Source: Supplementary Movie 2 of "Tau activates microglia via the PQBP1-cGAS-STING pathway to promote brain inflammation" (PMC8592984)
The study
The authors add recombinant human tau protein to microglia, the immune cells of the brain, in culture and in mouse brain, and test whether the protein PQBP1 takes part in how these cells respond to tau from outside.

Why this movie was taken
It is one of a set of live recordings comparing different tau forms in primary mouse microglia with normal PQBP1. The cells were transfected to express PQBP1-EGFP (green). Here the tau is wild-type Tau 441 (a 4R form), polymerised by incubation beforehand and labelled with TAMRA (red). It was added to the medium at 0 h on the printed clock, so negative times are before addition. The grey image is transmitted light and shows the cell bodies. Single panel, laser-scanning microscope with a ×60 setting, one image about every 15 min; the clock runs from about -18 h to 77 h. No scale bar is given.

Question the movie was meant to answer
Does polymerised tau enter the microglia, and where are the tau and PQBP1-EGFP signals in the cells over time, relative to each other?

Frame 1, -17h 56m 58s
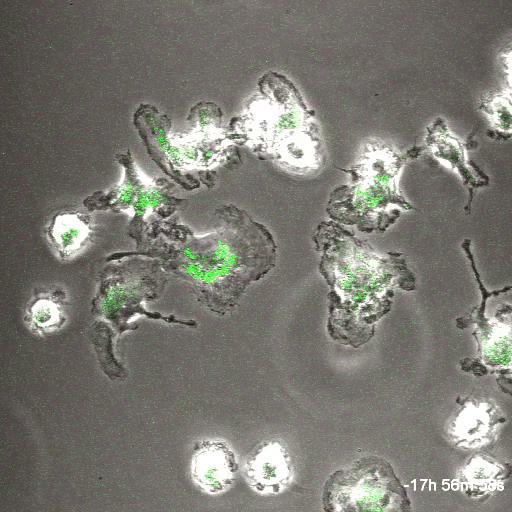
These are primary mouse microglia, the brain's resident phagocytes, kept in culture about 18 h before tau is added. Microglia sample their surroundings with motile, actin-driven ruffles and processes, and take up protein aggregates by phagocytosis, macropinocytosis and receptor-mediated endocytosis into endosomes and lysosomes. PQBP1 is known mainly as a nuclear protein in RNA splicing, but in other innate immune cells it also acts in the cytoplasm, where it binds retroviral DNA and helps activate cGAS-STING signalling. The experiment asks whether polymerised tau gets in and whether it then meets PQBP1.

For now the cells are at a tau-free baseline, with no TAMRA signal visible. They are already diverse and probably partly activated by culture: some are spread thin with broad, ruffled lamellae, some extend slender processes, and others are rounded and phase-bright, so weakly spread. PQBP1-EGFP differs in strength between cells, as expected after transfection, and lies in the cell body rather than the thin margins. In the brightest spread cell it forms a granular crescent around a dimmer area, probably the nucleus, which suggests a largely perinuclear cytoplasmic pool. With no nuclear marker this is tentative, and lysosomal autofluorescence could contribute to the weaker granular signals.

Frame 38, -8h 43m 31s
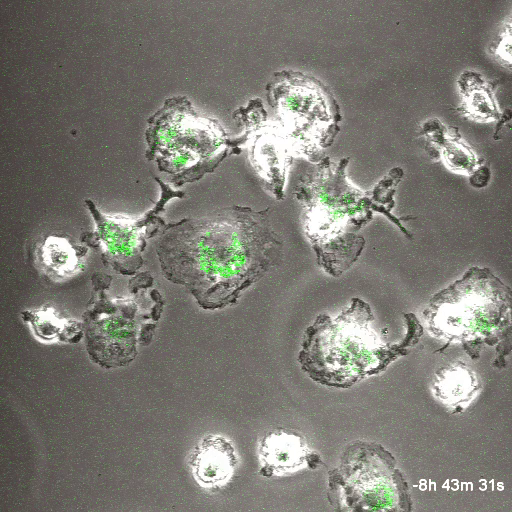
The microglia are still patrolling without tau: over nine hours they keep rebuilding their edges but mostly stay in their own neighbourhood, and no TAMRA signal is visible. Two spread cells on the right that began in contact separated within about three hours. The lower one drew into a narrow, elongated body, then spread again with a broad ruffled margin and a curved arm. On the other side of the field, the lower-left neighbour of the largest cell withdrew its long processes and became more compact. Such cycles probably reflect actin-driven protrusion alternating with actomyosin contraction, so later shape changes alone cannot be credited to tau. Most rounded cells remain weakly spread.

PQBP1-EGFP is steadier than cell shape. The largest spread cell keeps its granular horseshoe around the same dim centre while its lamella reshapes, which strengthens the perinuclear cytoplasmic reading. In the moving cells the signal travels with the cell body and stays out of most thin protrusions. The granules could be associated with organelles, but without a marker that, and an autofluorescent contribution, remain open.

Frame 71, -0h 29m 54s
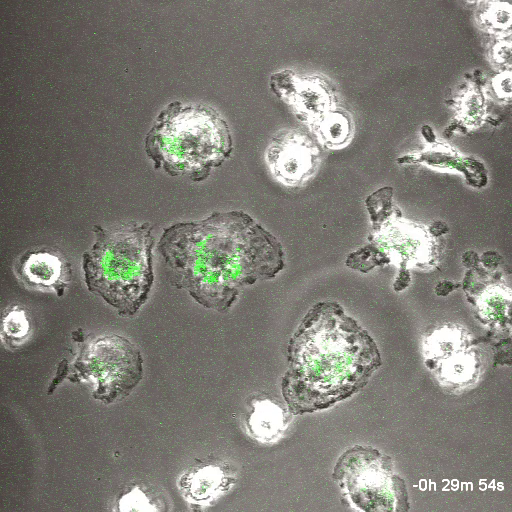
The microglia reach the eve of tau addition still remodelling in both directions, with no TAMRA signal visible. The lower cell drew its curved arm back into a continuous ruffled margin by about -6 h and then stayed broadly spread. The narrow cell beside the largest one stayed elongated for hours, then flattened into a broad lamella within the last 90 minutes. In the upper cluster, the spindle-shaped cell rounded first and a spread neighbour followed by about -2 h, as the thin link to the cell on their left disappeared. Rounding is therefore partly a state that cells enter, probably through weakened adhesion or contraction, rather than a fixed class. Some weakly attached cells also change partners.

PQBP1-EGFP stays with the cell bodies. As the narrow cell flattened, its signal became a compact central patch, perhaps simply because the cell changed shape. The largest cell keeps its granular horseshoe, a stable reference for any redistribution after tau arrives.

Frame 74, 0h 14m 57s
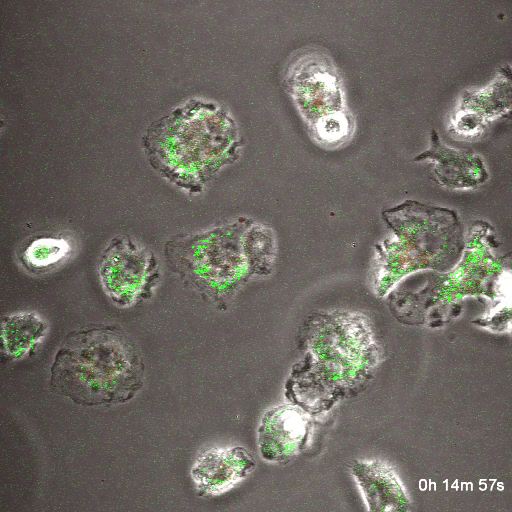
The microglia now meet labelled tau, and it begins to associate with them almost at once. Faint TAMRA is barely suggested in a few cells at 0 h. By 15 min it lies over the central cell body of several, including the newly spread right-hand cell, where it sits among and beside PQBP1-EGFP granules. In the largest cell the first signal is stronger in the hollow of the PQBP1-EGFP horseshoe than on the horseshoe itself. This speed and place fit rapid binding and endocytosis of small polymers, but surface-bound tau above the cell body would look similar. Dark, reddish particles in the medium and at the largest cell's edge are probably larger aggregates, the latter perhaps just captured.

Many cells change together between -15 min and 0 h: the narrow cell contracts, loose cells rearrange, and several bright bodies flatten. The transmitted-light background drops by about 13% in the same image, so handling, new medium or refocusing could explain this as well as tau sensing. The star-shaped cell's spreading had already begun before addition.

PQBP1-EGFP looks more dispersed in several cells, partly because they flattened. The largest keeps its horseshoe, but the arc widens by about a fifth in this one step, before much tau has entered. Overlap with tau is not yet established.

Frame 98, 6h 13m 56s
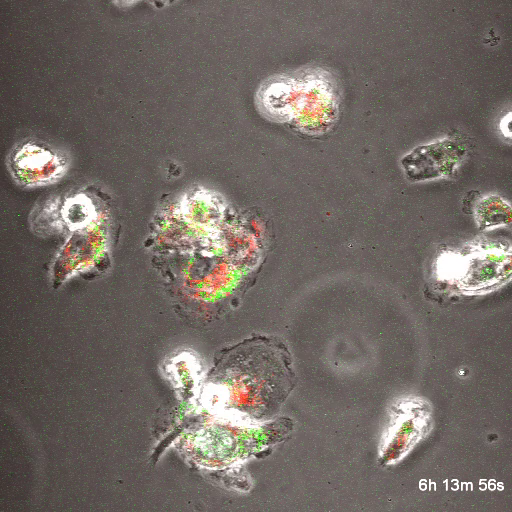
The microglia are accumulating tau and gathering it deep inside the cell body, which makes true uptake much more likely than surface binding. TAMRA is faint at 1 h, distinct by 2-3 h and strong in most cells by 6 h. It concentrates beside the nucleus while most of the thin lamella stays nearly clear, as in the newly spread lower cell. Surface-bound polymer should not favour this site so strongly; endosomes carried inward along microtubules to late endosomes and lysosomes would, though no marker identifies them. Loading is uneven: one right-hand cell still has little.

In the largest cell, tau fills the hollow between the dim nucleus and the PQBP1-EGFP horseshoe, which lies outside it. Between 2 and 5 h the arc is about a quarter wider than before tau, so the incoming cargo may be pushing PQBP1-EGFP outward. The hollow existed before tau, however, and the arc had already widened at addition and narrowed briefly as the cell contracted near 1.75 h, so cell flattening could contribute as much. The pools mostly adjoin, with mixed signal at the border; contact is possible but unproven.

The cells also travel and cluster more. An upper-left neighbour rounds, respreads, then joins the largest cell by 3 h, followed by another. Tau-induced activation is one explanation, ordinary motility another.

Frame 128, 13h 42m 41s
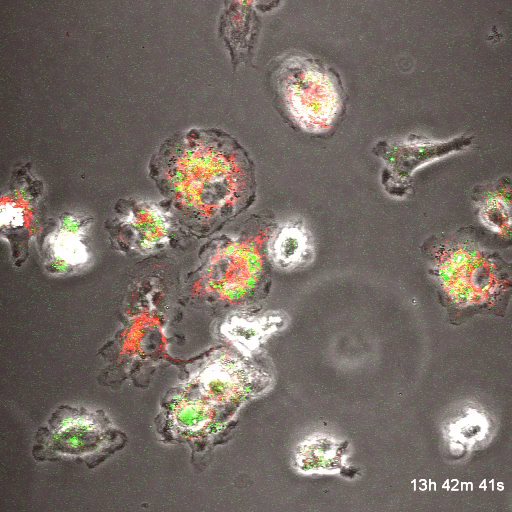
The loaded microglia carry their tau with them as they crawl, so it now behaves as internal cargo, and they are still taking up more: TAMRA per unit of cell-covered area rises by about a third between 6 and 13.7 h. The lower tau-rich cell repeatedly rebuilds its polarity: its lamella swings around, it then draws out a long tail, and by 12.5 h it has crossed to the other side with a broad fan ahead. TAMRA stays packed beside its nucleus and extends into the tail, as expected for endosomes and lysosomes moved on microtubules. This cell shows almost no PQBP1-EGFP, so strong loading does not need much tagged protein, though endogenous PQBP1 is invisible here.

What is probably the largest cell contracts around 11-12 h, blurring its pattern, then respreads with tau again between the nucleus and the PQBP1-EGFP crescent. Its upper neighbour and a right-hand cell instead show intermixed signals around dark, nearly signal-free nuclei. Close association is therefore more plausible, but overlapping layers could mimic it. The spindle-shaped right-hand cell still holds little tau, so uptake continues unevenly.

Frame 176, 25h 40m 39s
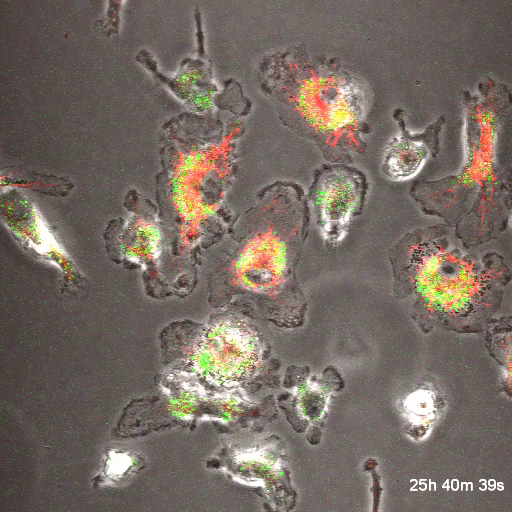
The loaded microglia now spread part of their tau cargo outward, while most of it stays beside the nucleus. Loading itself levels off: TAMRA per unit of cell area rises until about 17 h, then holds. Short TAMRA streaks reach into the fan of the tau-rich, PQBP1-EGFP-poor cell by 14.5 h, and clear radiating strands by 17.2 h, before it crawls out of view. From about 20 h several well-spread cells show them, most strikingly an elongated cell at 22-24 h. These could be endolysosomes lined up or stretched into tubules along microtubules; in macrophages, endolysosomes become a tubular network on activation (PMC6913987). Tau that reached the cytosol and bound microtubules, or dye in mitochondria, could look similar.

Shape contributes: the upper cell flattens after 18 h and its strands emerge as it thins. The central cell shrinks at 16 h, leaving fine fibres at its edge, then respreads.

PQBP1-EGFP stays perinuclear and largely absent from the strands. About four-fifths of its area now also carries TAMRA, but only about half of the TAMRA area carries PQBP1-EGFP. Crowding in the same perinuclear zone would produce much of this overlap by itself. Nuclei remain dark. Some PQBP1-EGFP-positive cells still hold little tau, so visible expression does not predict loading.

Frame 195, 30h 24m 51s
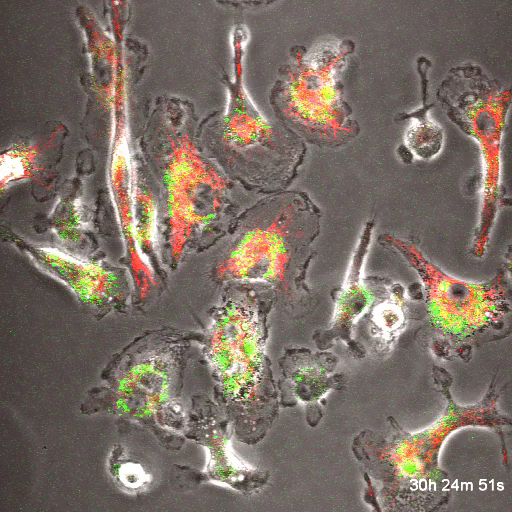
Migration now dominates: tau-loaded microglia crawl in among their neighbours and take their cargo with them. One cell enters from above at about 27 h, advances behind a blunt front, then stretches by 30.4 h into a long bipolar body running alongside the upper flat cell. Arrivals and spreading raise the share of the field covered by cells from about two-fifths to a half. This is more travel than at baseline and would fit tau-induced activation, but time in culture and ordinary motility could also explain it.

Cell polarity reshapes the cargo. TAMRA runs through the long cell to its leading tip, fills the narrow process of the right-hand cell as it elongates after 28 h, and still forms strands in flat lamellae. Motor-driven endolysosomes would extend this way, although thin processes also channel the cytoplasm.

PQBP1-EGFP stays more central, mixing with tau in thick cell bodies, where vertical overlap is hard to exclude, and thinning toward tau-rich tips. Nuclei in flat, loaded cells remain dark. The slender PQBP1-EGFP-positive cell right of centre stretches and shortens with little tau, so motility alone does not ensure loading. Clearance is still not evident.

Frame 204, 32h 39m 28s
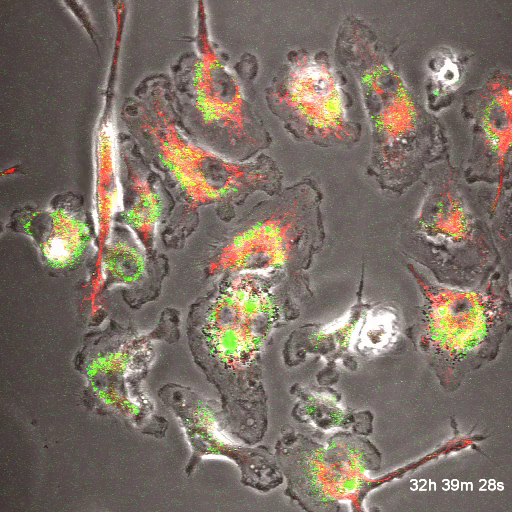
The tau-loaded microglia are searching back and forth rather than migrating in one direction. The long bipolar cell withdraws its leading end within 30 minutes, leaves a thin, TAMRA-containing process by 31.2-31.4 h, then pushes its body back along nearly the same path, ending with a branched, tau-rich tip. Such fast reversal suggests actomyosin contraction at one end and renewed protrusion, with tau organelles probably following the microtubules. The upper central cell instead pulls in its tail and crosses rightward within about two hours, keeping TAMRA beside its nucleus behind a nearly clear lamella. Two more loaded cells arrive from above.

In the large flat cell, tau still surrounds the dark nucleus and radiates as strands, while PQBP1-EGFP stays in its one-sided perinuclear band, mixing with tau along the inner edge. The central-lower cell keeps bright PQBP1-EGFP-channel patches that shift as it reshapes without matching tau, perhaps protein accumulations or autofluorescent bodies. Tau-poor cells remain tau-poor, and clearance is still not evident.

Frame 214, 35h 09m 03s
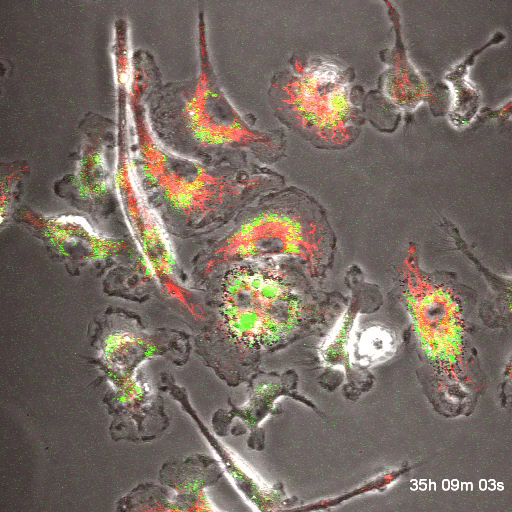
The microglia keep remaking their polarity, and the tau cargo rearranges with them without leaving the perinuclear pool. The bipolar cell recoils again by 33.2 h into a short body, re-extends by about 34 h, then bends toward the central cells with a tau-filled tip: a third probe of much the same space, probably alternating contraction and protrusion. The cell with bright PQBP1-EGFP-channel bodies does the reverse, thinning its lower lamella to a tail and withdrawing it by 34.4 h. These bodies now look round and smooth, with little TAMRA, more like vacuoles or inclusions than tau-containing endosomes; autofluorescence remains possible.

The dome-shaped cell above it settles into a layered order as its lamella broadens: nucleus, tau, then an outer PQBP1-EGFP arc, with mixing at the border. The pools are therefore probably neighbouring compartments with partial overlap.

A tau-poor cell below also stretches into a long spindle, so elongation does not require heavy loading. Clearance is still not evident.

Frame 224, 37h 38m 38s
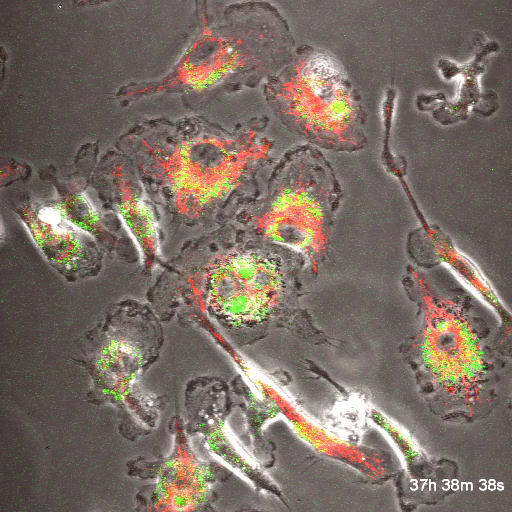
Two tau-loaded microglia now move their whole bodies rather than only probing. The bipolar cell slides past the inclusion-bearing cell by 36.4 h, then advances behind a broad, TAMRA-rich front and trails a thin tau-containing tail. A second small cell is left behind at its former site, so the long body seen earlier probably included two aligned cells. A loaded cell from the upper right crawls past the large right-hand cell, its rear drawn into a very long tether. Tails like these suggest the front outruns rear detachment, and TAMRA within them fits organelles strung along microtubules.

The inclusion-bearing cell sends a granule-filled arm toward its rounded neighbour by 36.9 h, then retracts it, leaving fine fibres. Its PQBP1-EGFP-channel bodies stay behind as mobile granules enter the arm, more like bulky inclusions than transported endosomes.

In the flat right-hand cell, tau rings the dark nucleus inside a PQBP1-EGFP-rich zone, with mixing between them and tau strands beyond: neighbouring, partly overlapping pools. Clearance is still not evident.

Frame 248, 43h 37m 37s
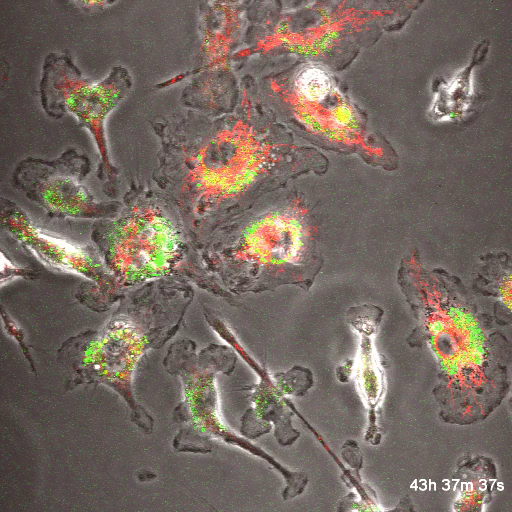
The microglia keep redistributing by cycles of protrusion and rear release, in opposing directions, which argues against one shared attractant. The bipolar cell's body advances out of view, while its rear stays anchored as a very long TAMRA-containing tail, coming free of the inclusion-bearing cell between 41.6 and 42.6 h. A spindle-shaped neighbour crawls the other way, then shortens its tail. The phase-bright rounded cell re-elongates by 41.6 h, so rounding was reversible, not death.

The inclusion-bearing cell contracts into a three-armed shape, then respreads by 43.6 h. Its PQBP1-EGFP-channel bodies are squeezed into a wedge, then become an irregular zone opposite most of its TAMRA. They are therefore deformable, not fixed solid inclusions as I implied.

The formerly tau-poor lower-left cell gradually gains TAMRA within its PQBP1-EGFP ring, with some overlapping puncta, probably late uptake, though flattening could reveal it. In the right-hand flat cell, tau remains perinuclear inside a one-sided PQBP1-EGFP band. Clearance is still not evident.

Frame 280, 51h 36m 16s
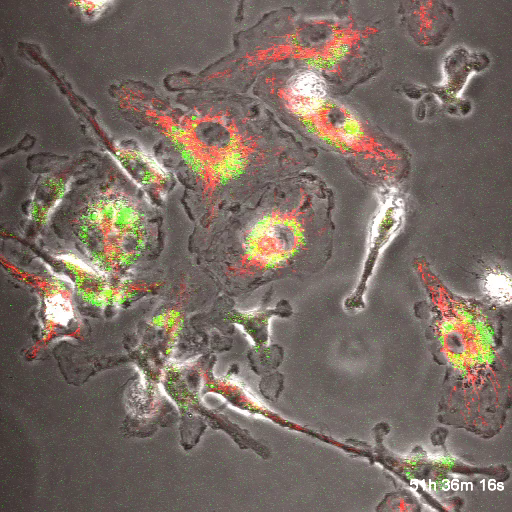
The tau-loaded microglia still hold their cargo about two days after addition, and their changing shape decides where it lies. The inclusion-bearing cell stretches until 46-47.6 h, drawing TAMRA into its lower arm, then spreads round by 49 h. Tau now forms a central column between two dark, nucleus-like areas, with PQBP1-EGFP granules around the outside. The cell may be binucleate, with endolysosomes gathered near a shared microtubule-organising centre, but vacuoles could look similar. Its PQBP1-EGFP-channel bodies persist.

The lower-left cell, which had begun to load late, pushes out phase-bright granular material as a round body at about 45-46 h, takes it back against its nucleus by 48 h, and pushes it out again by 51 h. This is probably a vacuole-rich lobe of its own or a corpse it carries.

The central flat cell extends tau strands first into a lower arm and then into an upper one, while PQBP1-EGFP stays beside its dark nucleus and mixes with tau only there.

The tau-poor spindle cell reaches a loaded cell without visibly gaining TAMRA. A loaded cell at the far right rounds within the last 75 minutes, leaving fine fibres; detachment, mitosis or death are all possible. Clearance is still not evident.

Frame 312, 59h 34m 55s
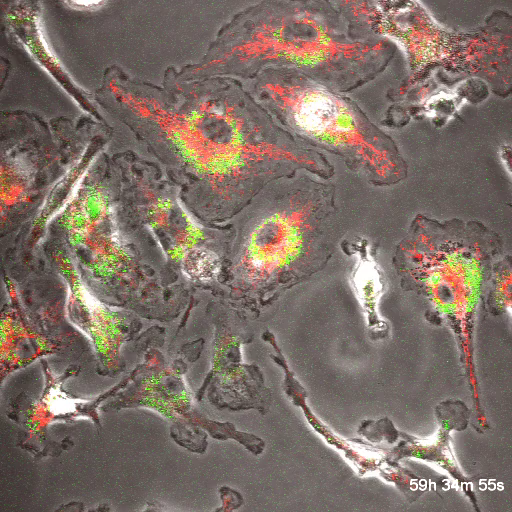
The tau-loaded microglia still hold their cargo beside the nucleus, and one leaves part of itself, or something it carries, behind and then fetches it back. The PQBP1-EGFP-positive lower-left cell moves up beside the inclusion-bearing cell from about 52 h, leaving its granular round body at the old site and staying joined to it by a long process. From about 55.8 h the process shortens, and the body is drawn back against the cell by 58.3-58.6 h. A vacuole-rich rear lobe that detached late would behave this way; a dying neighbour handled for phagocytosis is possible, but the cell already carried this material earlier, and the body remains distinct.

In the inclusion-bearing cell, the paired dark areas move with it through several shapes, with tau mostly between them, which strengthens the binucleate reading. The far-right flat cell reverses polarity: its strand-filled lower lamella narrows into a TAMRA-packed tail as a broad margin opens above, while PQBP1-EGFP stays perinuclear and one-sided.

The tau-poor spindle cell lengthens, rounds by 54.3 h, stays round for about four hours, then re-elongates undivided, so it probably detached only partly. A tau-containing process links two lower-left cells without clear transfer. Clearance is still not evident.

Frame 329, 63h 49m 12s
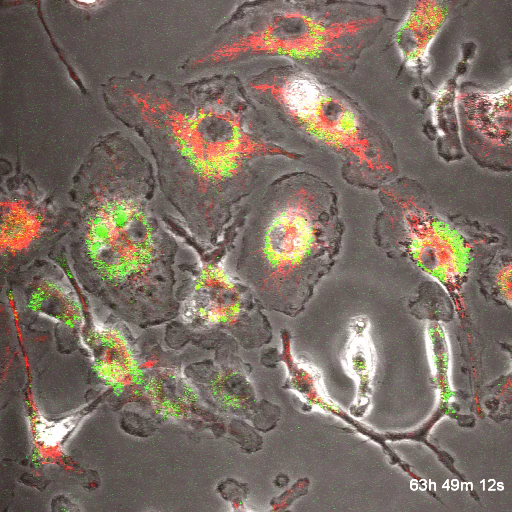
The PQBP1-EGFP-positive microglia takes its granular body back in close. The body merges with the cell's edge by 60.3 h, the cell contracts around it, and by 63.8 h granular material lies within the respread outline beside the nucleus, while the cell keeps its own tau. Because the same cell held such material in this position before it bulged out, reabsorption of its own vacuole-rich lobe explains this at least as well as phagocytosis, and material lying over or under the cell could look similar.

The inclusion-bearing cell flattens into a broad oval by 61.8 h, exposing two well-defined dark areas with tau between them and PQBP1-EGFP around: still probably two nuclei sharing one endolysosomal centre. Its PQBP1-EGFP-channel bodies round up again, with little TAMRA, so tau does not mark them.

Near the lower right, two cell bodies glide apart within 45 minutes but stay joined by thin processes. A left-hand cell's tau strands collapse into a dense perinuclear mass as it contracts after 62.3 h, which shows that cell spreading governs the strands. The tau-poor spindle cell again rounds and re-elongates undivided. Clearance is still not evident.

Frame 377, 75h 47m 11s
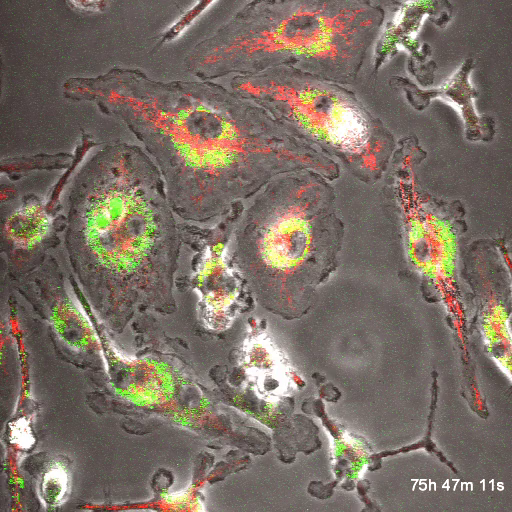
After more than three days, the well-spread microglia still hold TAMRA beside their nuclei, with strands reaching into the lamellae and PQBP1-EGFP in a one-sided, partly overlapping band. Clearance is still not evident, although retained dye does not prove that the tau itself is undegraded; in human microglia, fibrillar tau does resist degradation (PMC13053939).

The cell with the granular body puts it out again rather than digesting it: the body hangs from a narrow neck by 66 h, draws close by 67.6 h, dangles on a stalk again at 70.5-72 h, and lies against the cell from about 73 h. Repeated exit and return weigh against completed phagocytosis and favour a lobe of the cell or an adherent remnant.

Near the lower right, the tau-poor spindle cell meets a tau-containing neighbour by 65 h and rounds against it by 67.8 h. The pair becomes a phase-bright mass, but from 71.8 h two bodies are distinct, one holding TAMRA and the other a dark round area, so adhesion is likelier than fusion or engulfment. The PQBP1-EGFP-positive cell nearby slides its body along its own branched process, passing the fork by 71.8 h, probably through rear contraction along adhesions already in place.

In the upper right-hand cell, a phase-bright bulk passes from one side of the nucleus to the other; a large vacuole or an overlying cell could explain it.

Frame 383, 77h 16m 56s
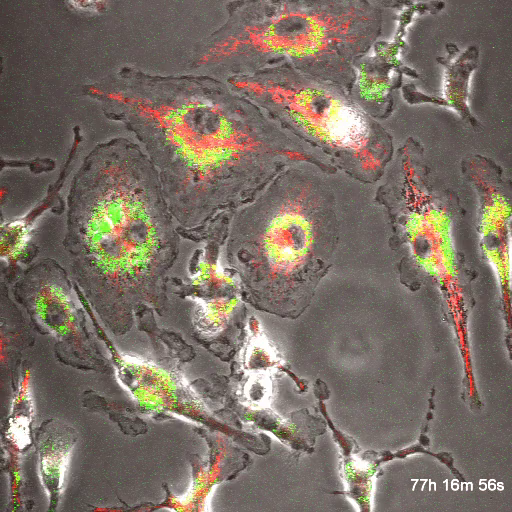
The tau-loaded microglia end the recording still motile and still holding most of their cargo. In two loaded cells followed throughout, TAMRA ends about a quarter below its level at 35 h, a drop that bleaching, changing shape or slow loss could each explain. The far-right cell crawls upward behind a blunt, nearly clear lamella, while PQBP1-EGFP and mixed TAMRA stay around its nucleus and TAMRA enters the narrowing rear. In its elongated neighbour, the parallel tau strands draw together as the long tail thins, while PQBP1-EGFP stays in the cell body. This fits tau organelles lined up on bundled microtubules, with narrowing of the process itself contributing.

The phase-bright pair stays two bodies, the upper holding TAMRA and the lower a dark round area, as expected for adhesion. The granular body is still visible against its cell.

Overall, the movie supports uptake of polymerised tau into a lasting perinuclear store, probably endolysosomal. Most of the PQBP1-EGFP-positive area now also carries TAMRA, while about half of the TAMRA area, including the strands, lacks PQBP1-EGFP. Overlap at this resolution cannot show binding or cGAS-STING signalling.

